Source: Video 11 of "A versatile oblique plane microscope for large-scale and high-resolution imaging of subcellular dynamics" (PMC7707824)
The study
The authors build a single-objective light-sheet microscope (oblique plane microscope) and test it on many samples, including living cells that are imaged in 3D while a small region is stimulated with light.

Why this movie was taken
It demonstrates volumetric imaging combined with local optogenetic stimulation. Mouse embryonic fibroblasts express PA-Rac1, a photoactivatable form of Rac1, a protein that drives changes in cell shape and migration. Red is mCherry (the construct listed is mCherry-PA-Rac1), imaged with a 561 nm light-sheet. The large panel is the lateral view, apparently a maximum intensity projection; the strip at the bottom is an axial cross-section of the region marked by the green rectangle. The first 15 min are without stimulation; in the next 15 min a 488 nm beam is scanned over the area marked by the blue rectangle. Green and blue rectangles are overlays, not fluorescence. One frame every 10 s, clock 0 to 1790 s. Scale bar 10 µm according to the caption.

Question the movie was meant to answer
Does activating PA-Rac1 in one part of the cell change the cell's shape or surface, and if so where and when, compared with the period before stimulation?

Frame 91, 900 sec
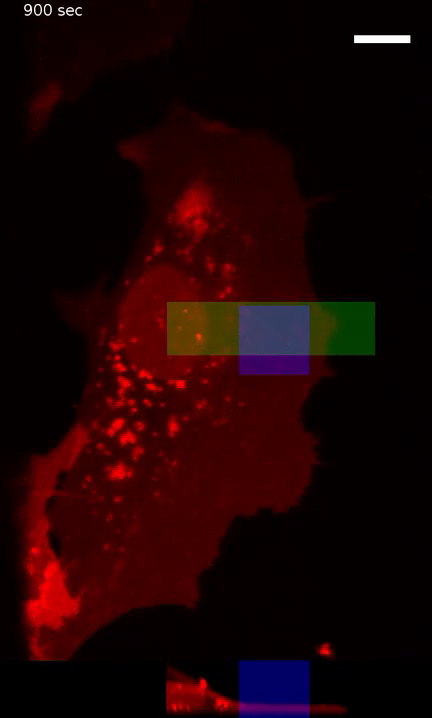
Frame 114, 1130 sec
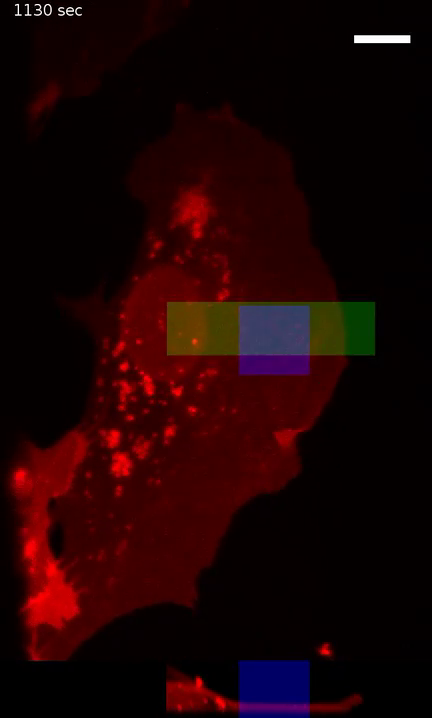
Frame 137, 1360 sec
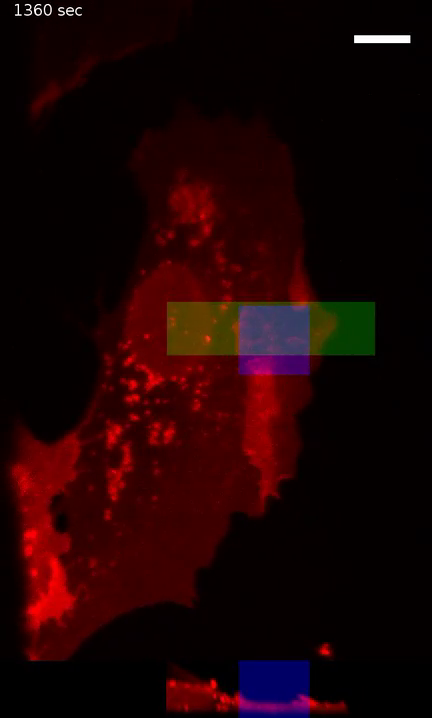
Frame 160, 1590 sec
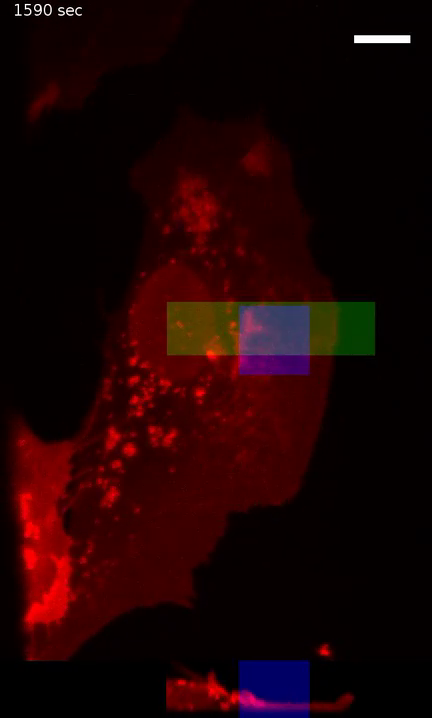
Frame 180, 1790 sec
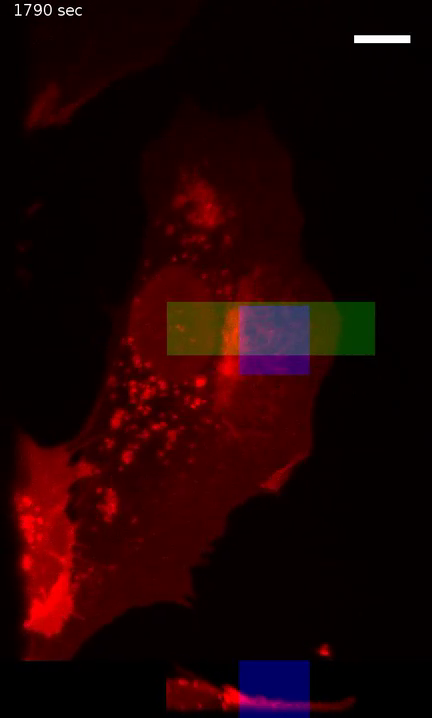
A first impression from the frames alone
Local light is followed by folds that rise together along a margin much longer than the lit patch. Seen: before light, the strip margin and the margin below it folded at different times (about 60-80 s versus 120-150 s). During light, the margin from the strip to the lower corner stands up as one fold at 1480 s, and a similarly long stretch does so at 1720-1730 s. By the scale bar, the 1480 s fold is roughly 30 µm long against a patch roughly 12 µm tall. The 1360-1380 s ridge lies mostly below the patch. Inference: active Rac1 may diffuse sideways, a Rac/actin wave may spread, or tension in a continuous sheet may make neighbouring sectors fold together. Light may then synchronize the margin rather than simply switch on ruffling inside the patch.

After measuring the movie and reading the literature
Lit fibroblast edge folds in longer pieces
In one fibroblast, during light on a 12 µm patch, four of four large folds of the nearby edge were 22-43 µm long, against at most 13 µm before light, and two of the four rose almost at once along their length.

One cell is available, and light always comes second, so cause cannot be tested here. Video 12 is the same cell.

Before light, the free margin ruffles in short pieces: in the strip at 80-100 s, below it at 140-150 s, in two separate stretches near 750 s. No continuous fold exceeds about 13 µm in pixel rows, and 0 of 89 frames exceed 20 µm. During light on a 12 µm patch, 4 of 4 large folds exceed 20 µm (22, 24, 36 and 43 µm), and 10 of 90 frames do. The edge itself agrees: the longest stretch retreating together is 40 µm against 15 µm, and advancing together 28 against 12 µm. The contrast survives noise-matched and equal-occupancy thresholds, though it shrinks to 24 and 22 µm at the strictest.

Is this coordination or just more ruffling? Moving blocks of 5, 10 or 15 µm independently in time does not reproduce the longest fold (p at most 0.008). The two longer folds are therefore coordinated; the first two, 22-24 µm, could be neighbouring ruffles that meet.

'Together' holds for 2 of 4. The first sweeps up from the lower corner outside the patch, the second sweeps down, and only the folds near 1480 and 1710 s rise without measurable lag at 10 s sampling. Figure 7C shows the first event out of step. Over the whole lit period edge velocity is essentially uncorrelated at 27 µm (0.02), and Video 12 shows a break near the strip.

My favoured cause is that a broad lamellipodium advances and then folds back as a sheet. Its components are known: PA-Rac1 gives extension then curling (PMC4029798) and long ruffles lifting off lamellipodia (PMC8042924). Here, a shared near-simultaneous advance precedes 1 of 4 folds; before the last the advance is staggered, and the first begins where the edge had not advanced. How the response reaches beyond the box is untested. Row 400, outside it, advances first, which speaks against simple spread from the box and leaves stray blue light possible. Other sides of the cell also changed somewhat, although top ruffling did not.

Frame 90 is misplaced and display gain changes at 900 s; neither explains an edge-position result. The paper reports large-scale ruffles and changed protrusion in 7 cells, with 6 controls, but no coherence along the edge in the text and figures read. Those cells are the missing test.

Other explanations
1. Active PA-Rac1 spreading sideways from the box (about 35% as a contributor; compatible with the best explanation). For: upper rows advance later, 260 at 1050 s and 240 at 1130 s. Against: the earliest row to pass 1.5 µm is row 400 (940 s), outside the box, before rows 320 (1010 s) and 360 (990 s) inside it. No sensor.
2. Blue light beyond the drawn box (about 35%). For: the blue beam enters separately and is scanned by a galvo; the drawn box is only an overlay; rows just outside it respond as early as those inside. Against: no measured dose; top fold occupancy unchanged.
3. Travelling actin/Rac wave. A and B about 55%: opposite, clear lags. C and D about 15%: no lag slope, though lags under 10 s cannot be seen.
4. Independent ruffles merging because ruffling is more frequent (about 5% for C and D). Block shifts of 5-15 µm reject it. For A and B, 22-24 µm lies inside the 10 and 15 µm-block nulls, so chance merging is not excluded for those two.
5. Spontaneous change with time or from imaging (about 20%). For: one cell, light second, some change on other sides. Against: edge-velocity coherence did not grow between the two halves before light.
6. Display or splice artefact (under 3%): edge position alone shows the change.

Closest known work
Nearest: PMC8042924 (opened). PA-Rac1 in RPE1 cells gives larger, straighter ruffles, length rising with laser power, lift-off from lamellipodia, and merging. Same: PA-Rac1, long folds, lift-off, volumetric view. Differs: wide-field light; no phase along the margin in the parts read. Left as new: fold length and timing along an edge beyond a small lit box, in 1 cell.
PMC4029798 (opened): local PA-Rac1 light in PC-3 cells, extension then curling ruffle. Differs: response described at the lit site; no coherence along the edge in the parts read.
PMC10393062 (opened): local Opto-RhoGEF changes 'not restricted to the photo-activation area but still near that area'. Same: response wider than light. Differs: endothelial cells, GEF recruitment, no fold timing in passages read.
PMC7380942 (opened, introduction passages only): RhoA/Rac1 oscillation at the leading edge; no local light in passages read.
PMC5481797 (not opened, abstract): circular dorsal ruffles as actin fronts.

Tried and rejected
Raw brightness across 900 s: rejected, gain changes. Frame 90 as a fold before light: rejected, misplaced. Left margin as unlit control: rejected, neighbour overlap. Video 12 as replicate: rejected, same cell; shorter maxima reported. 5 µm shuffles alone: too easy a null given 10 µm coherence before light, so repeated at 10 and 15 µm. My earlier wording that the whole margin folds almost at once, that the advance always precedes folding, and that the top argues against a whole-cell effect: narrowed, because 2 of 4, 1 of 4 and a check do not support them. Scripts in checks stopped with errors and were corrected in checks.

